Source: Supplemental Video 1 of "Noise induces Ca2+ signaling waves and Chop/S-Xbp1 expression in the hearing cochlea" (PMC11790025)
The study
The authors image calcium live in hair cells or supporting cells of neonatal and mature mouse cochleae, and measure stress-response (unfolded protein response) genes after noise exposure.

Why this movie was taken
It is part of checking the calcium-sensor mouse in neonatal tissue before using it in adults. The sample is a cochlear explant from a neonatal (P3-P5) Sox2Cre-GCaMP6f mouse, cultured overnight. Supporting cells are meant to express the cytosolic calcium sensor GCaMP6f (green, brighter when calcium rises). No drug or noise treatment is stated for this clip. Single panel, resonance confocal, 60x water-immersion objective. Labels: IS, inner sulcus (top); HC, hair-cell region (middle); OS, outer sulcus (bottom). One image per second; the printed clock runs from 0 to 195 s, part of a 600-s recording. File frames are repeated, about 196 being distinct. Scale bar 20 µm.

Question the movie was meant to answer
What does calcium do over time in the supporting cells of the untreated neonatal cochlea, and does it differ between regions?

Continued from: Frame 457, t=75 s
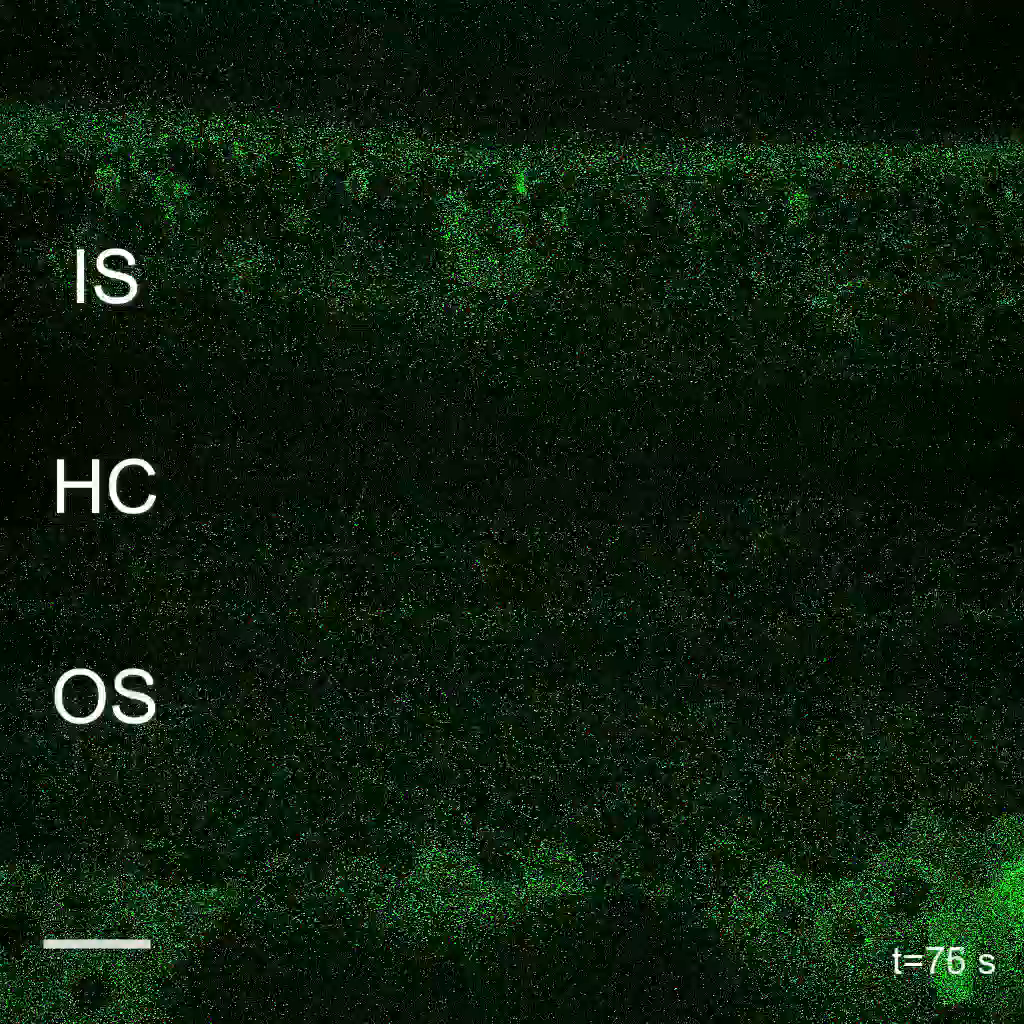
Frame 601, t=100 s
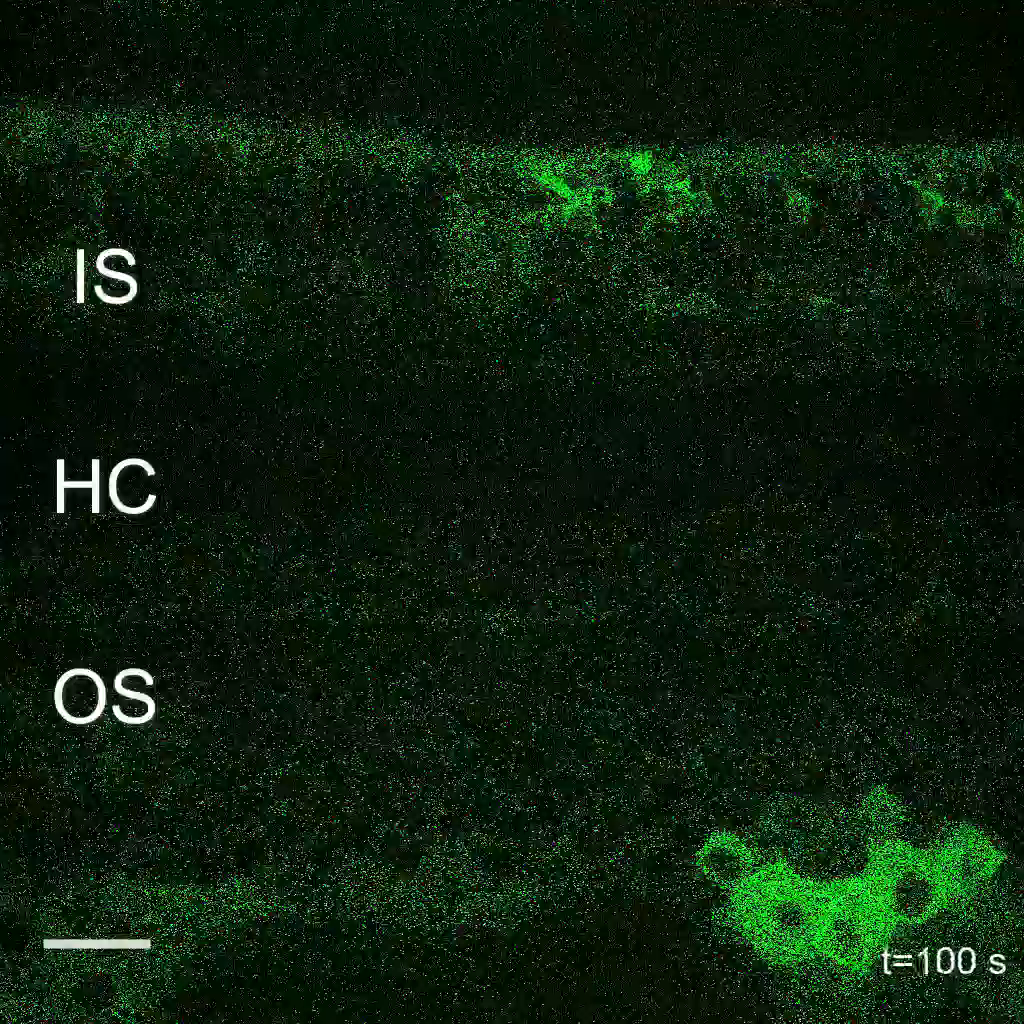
The inner sulcus now produces its own multicellular calcium response. A small medial signal at 78 s becomes, by 79 s, a bright GCaMP6f patch over 20 µm along the medial edge and about 30 µm deep, running out of view and outlining dark cell profiles. Its front creeps to nearly 40 µm by 84 s, a few µm per second, while its core dims from 82 s and only strands remain at 88 s. This fits ATP- and IP3-driven store release spreading through Kölliker's organ and then clearing. From 88 s a second medial site builds slowly, reaching almost 40 µm at 100 s, as thin, branching profiles, perhaps cytoplasm squeezed between unresponsive cells or interdental cells. Cells between the sites stay mostly dim, so ATP diffusion or a separate start is likelier than a continuous wave.

The outer sulcus gives single-cell transients at 79, 81 and 91 s, then a rapid sequence. At 98 s a middle border group about 28 µm across is bright; by 99 s the signal has moved along the border, and a separate cell beside the first-wave group has risen. At 100 s that group responds again, nearly 60 µm across, 25 s after its last response. The separate cell, rather than the border wave, may have triggered it, since about 20 µm between them stayed dim. The hair-cell band stays dark.

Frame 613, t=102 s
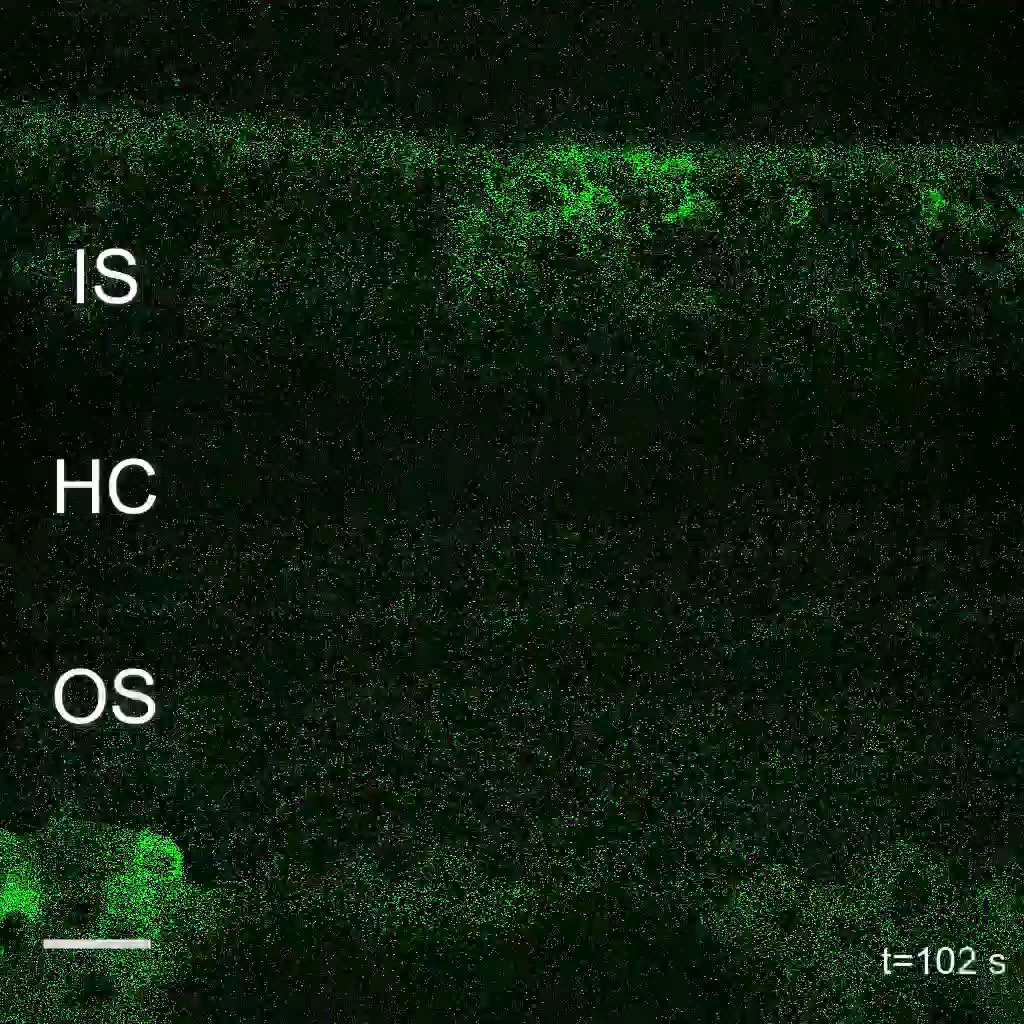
The outer sulcus shifts its activity from one local group of cells to another. The group bright at 100 s drops to a faint cytoplasmic glow at 101 s, while a neighbouring cell at the edge of view brightens briefly, perhaps the tail of outward spread. At 102 s a separate group lights up at the opposite end of the border, about 40 µm across and running out of view: two bright clusters flank a dimmer cell. Roughly 90 µm of quiet border lies between the groups, so a new start is likelier than a gap-junction wave, though spread outside this plane remains possible. The dimmer cell may have passed on IP3 while releasing little calcium itself, or may be recovering.

The inner sulcus signal changes more slowly. A flat patch flares at the medial edge at 101 s and fades by 102 s, leaving mottled GCaMP6f over about 45 µm, consistent with weak store release in several cells. The hair-cell band stays dark.

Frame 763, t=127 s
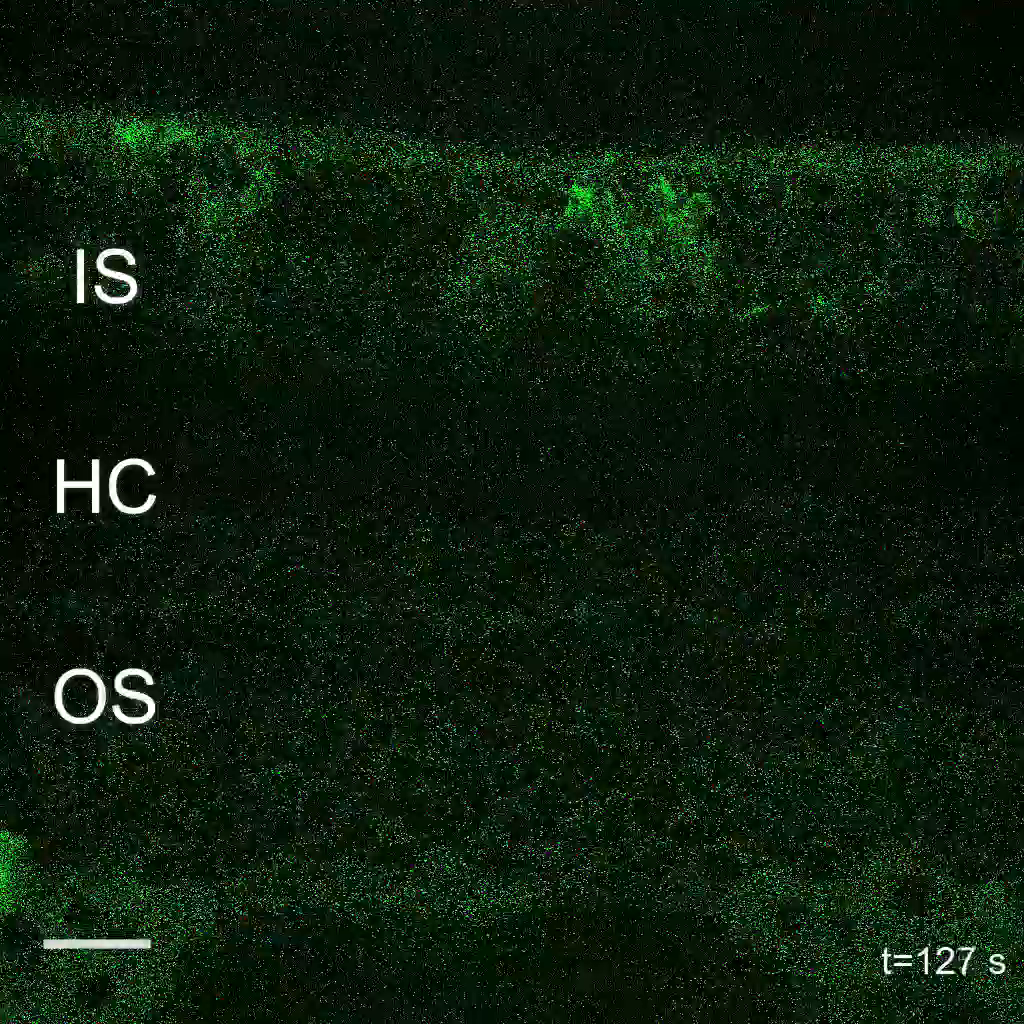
The two regions now differ clearly in timing: the inner sulcus holds a prolonged, slowly shifting calcium response while the outer sulcus gives brief ones that move. The medial inner sulcus site, active since 88 s, keeps GCaMP6f raised in branching profiles over 40–45 µm, and from 113 to 117 s a separate patch about 14 µm wide appears nearer the hair cells. From about 122 s a second site builds some 45 µm along the sulcus, with a flat patch at the medial edge at 127 s. Repeated ATP release driving asynchronous store release could sustain this; slow clearance or a focus change could contribute.

The outer sulcus is nearly quiet from 104 to 111 s. A middle border group about 32 µm across is bright at 114 s, and by 115 s the signal has shifted some 20 µm along the border, away from the first-wave group. A group farther in the same direction fires at 118 s and spreads back toward the middle at 119 s; two quiet seconds separate these. Also at 119 s cells at the edge of view beyond the first-wave group light up, and weaker signals appear successively along the border at 120, 121 and 122 s, a run toward the middle that skips most of that group. Edge cells fire again at 125 and 127 s. The hair-cell band stays dark.

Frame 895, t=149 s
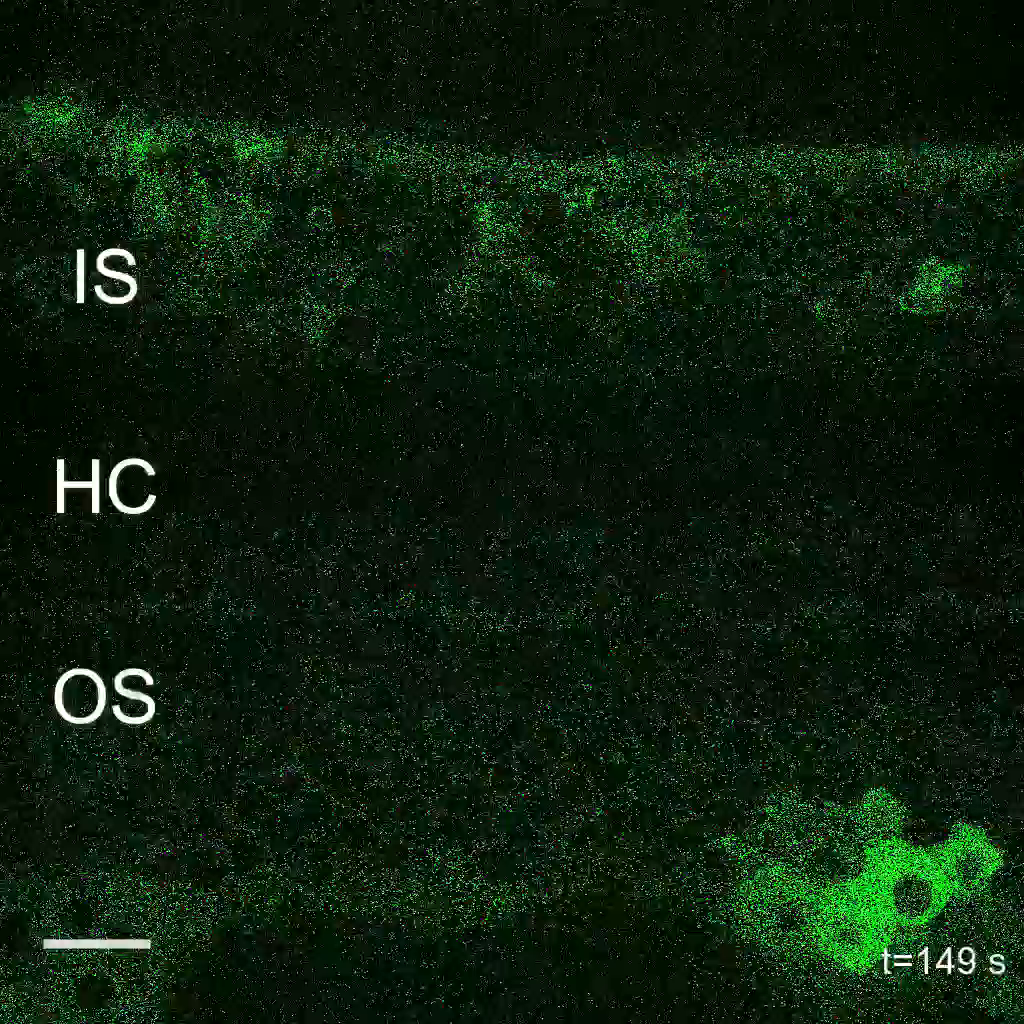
The outer sulcus now shows activity travelling from cell to cell along its lateral border, while the inner sulcus continues its slow response. At 133 s one border cell brightens; its neighbours follow at 134 and 135 s, a front moving 15–25 µm each second toward the middle. The border is quiet at 136 s, so the first-wave group's response at 137 s may be a new start. At 144 s a cell near the opposite end brightens, a group at 145 s and the cell at the edge of view at 146 s. A second run goes the other way: an elongated middle cell at 147 s, the next cells at 148 s, and at 149 s the first-wave group, about 55 µm across, its front covering 25–35 µm each second. That order shows the group was recruited along the border, although an unseen source could have helped. Junctional IP3 and released ATP remain likely carriers, and GCaMP6f is strongest around two dark nuclei and weaker toward the hair cells.

In the inner sulcus, the site active since 88 s weakens by 149 s, while the second spreads over about 40 µm by 138–141 s and then breaks into patches. A separate cell-sized patch nearer the hair cells appears at 149 s, so activity is not only medial. The hair-cell band stays dark.

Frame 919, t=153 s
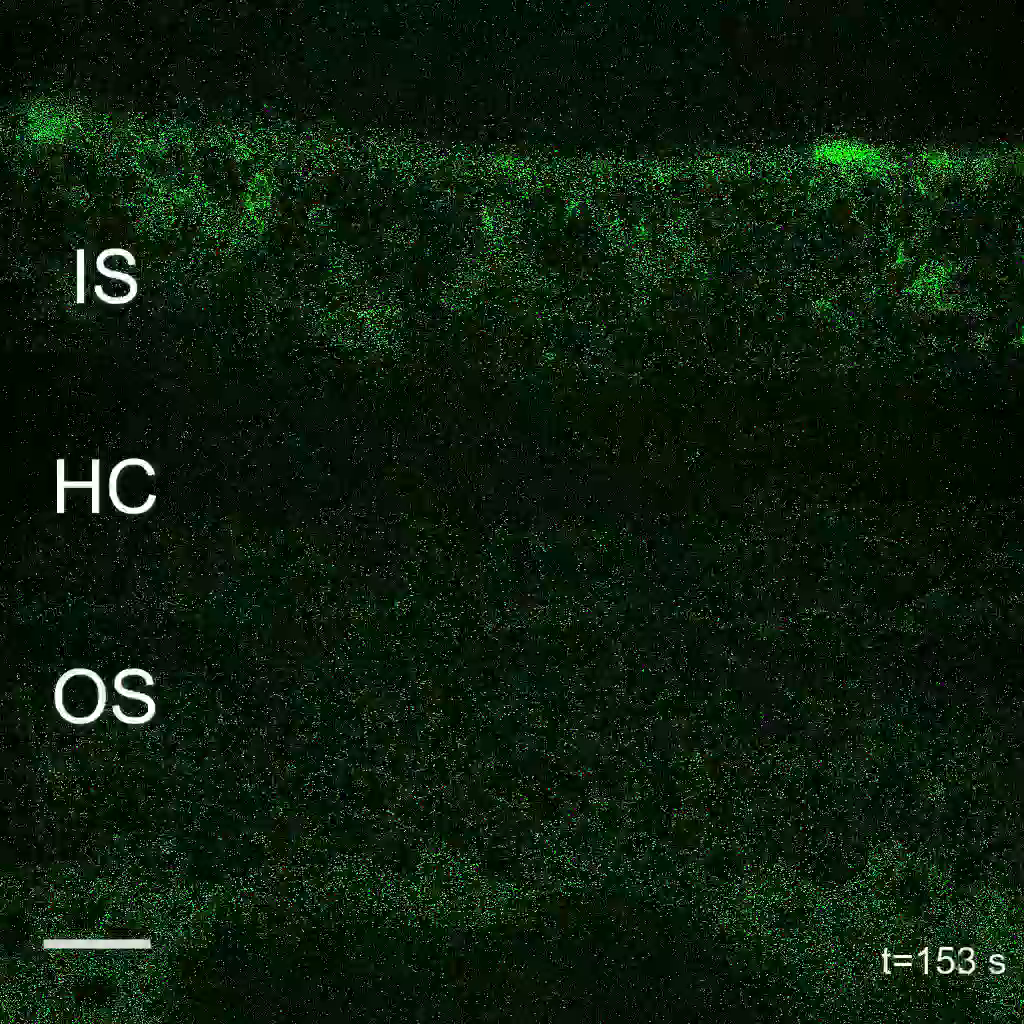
The outer sulcus shuts off its strong response within one image, while the inner sulcus becomes active at more places. As the group dims to a faint glow around its nuclei, a cell at the edge of view, next to the group's outermost bright cell, lights up and is dim by 151 s. This fits a brief outward spread by junctional IP3 or released ATP. No strong outer sulcus transient follows by 153 s.

Along the medial inner sulcus, flat patches flare and fade at scattered sites from 151 s, the brightest about 13 µm wide at 153 s. It was faint while a spot 16 µm away was bright, so activity may have passed between them; others are too far apart for an obvious single wave. Deeper profiles change more slowly: the cell-sized patch nearer the hair cells persists, and another weak one develops. Fast local release on a sustained, ATP-driven background could explain both, though the patches may be thin cell edges or blebs. The hair-cell band stays dark.

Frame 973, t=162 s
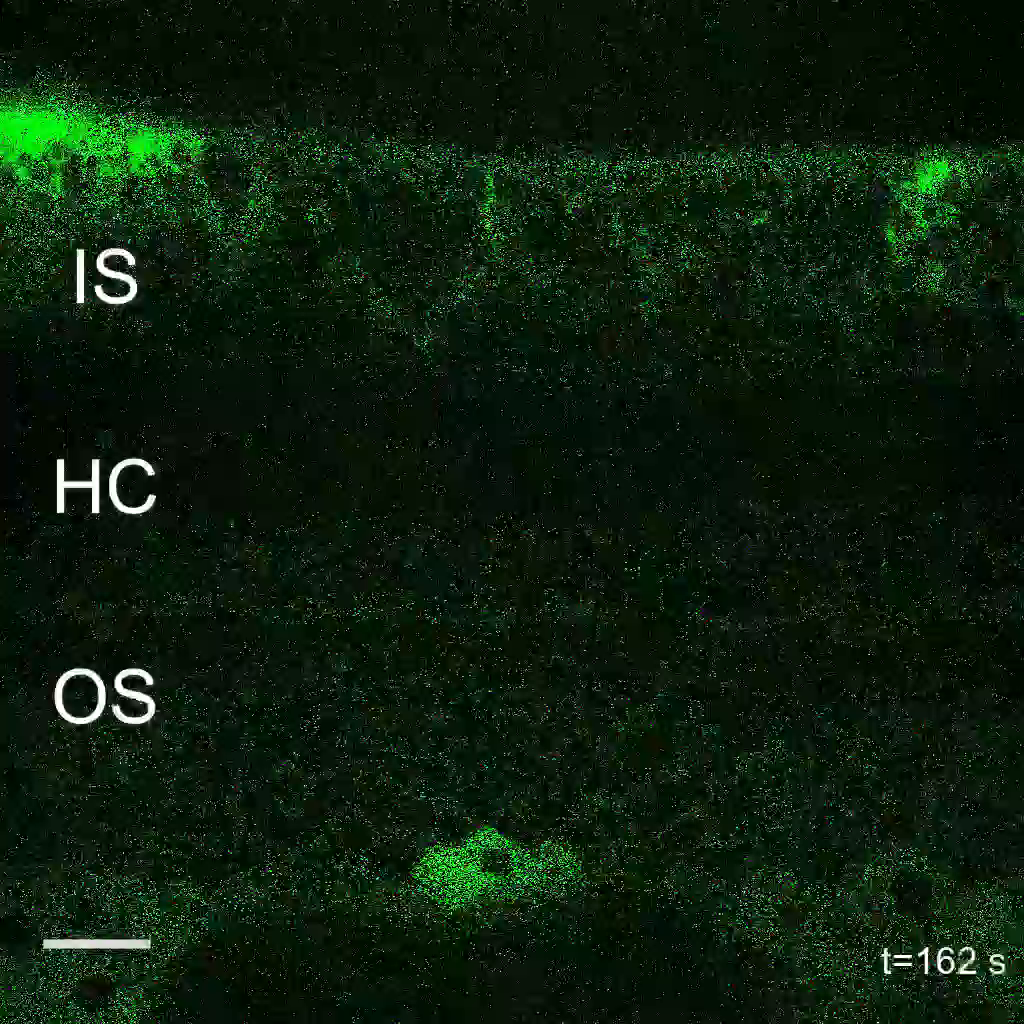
The inner sulcus launches its strongest calcium response so far, and this one spreads visibly. The medial edge is dim there at 157 s, but at 158 s GCaMP6f is bright over about 15 µm at the edge of view; it reaches 29 µm at 159 s, 36 µm at 160 s and 42 µm at 162 s. The advance slows from about 14 µm/s to 2 µm/s. In other work, damage-evoked cochlear waves also start at 10–15 µm/s and slow with distance [PMC10899329]. Released ATP driving IP3-dependent store release in successive cells would fit, and a fainter rise extends toward the hair cells. The source may lie out of view. About 125 µm away, branching profiles brighten separately, without a visible bridge.

The outer sulcus keeps its rapid rhythm. A middle border cell about 20 µm wide is bright at 154 s; by 155 s about seven touching cells, over 55 µm, have lit up around it, and they are dim by 156 s. A group about 40 µm across at one end of the border fires at 158 s and the edge cell beyond it at 159 s. At 161 s a middle border cell brightens, then at 162 s a 32 µm group extending from it, which overlaps the 155 s group. Some cells may therefore recover within about 7 s. The hair-cell band stays dark.

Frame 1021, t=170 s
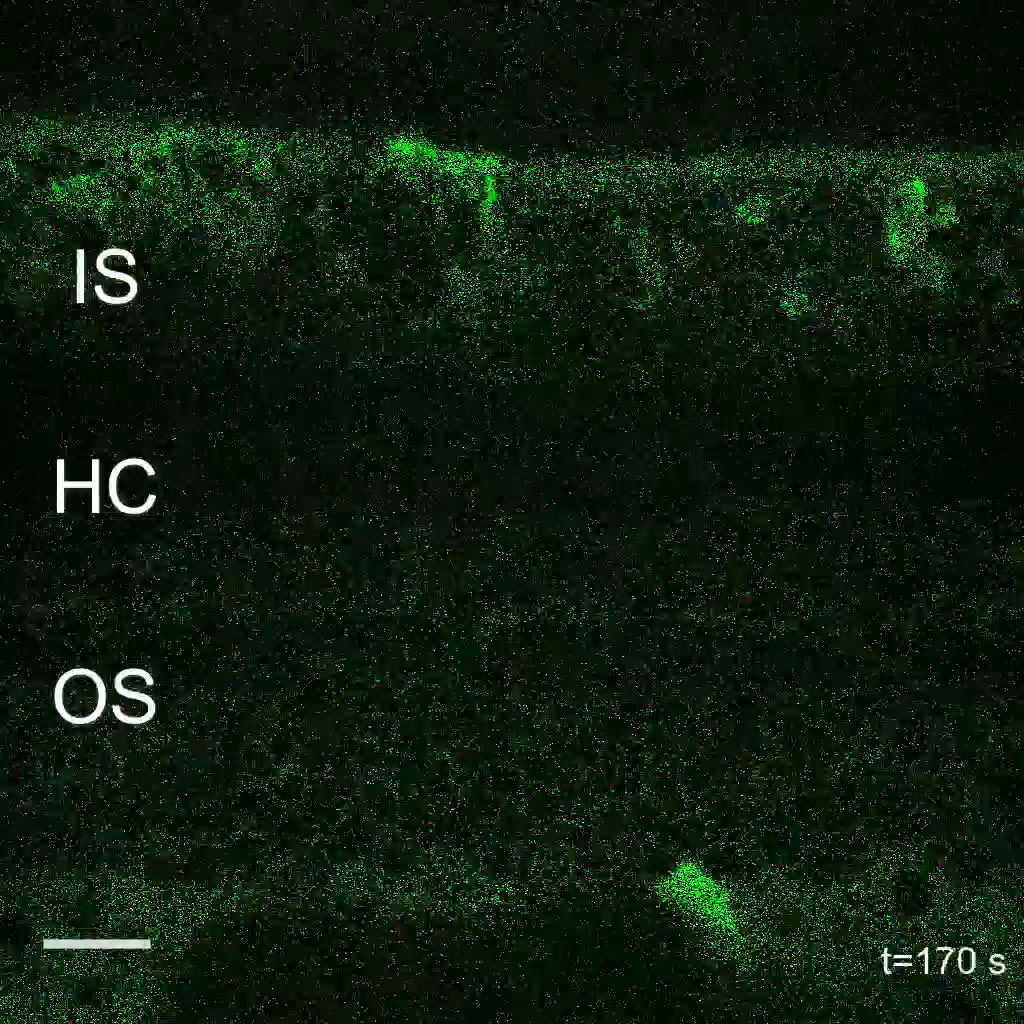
The large inner sulcus response fades at its core while activity advances along the medial edge in steps. The brightest cells peak at 162–163 s and decline over about five seconds, to roughly half by 165 s and near rest at 170 s, a slower recovery than the one-image clearance of the outer sulcus. The bright front reaches about 53 µm at 165–166 s and stalls there. After a dim gap of about 25 µm, a new site rises at 167–168 s and becomes a flat patch about 20 µm long by 170 s. ATP diffusing past poorly responsive cells could explain the jump; a separate start is also possible. At the distant branching site, a flat patch flares at 163–165 s while deeper profiles persist beyond it. Small ring-like profiles nearby may be cell tips or blebs.

The outer sulcus group is dim by 163 s. Cells at the edge of view fire briefly at 164–165 s, then after several quiet seconds one elongated border cell fires at 170 s, probably independently. The hair-cell band stays dark.

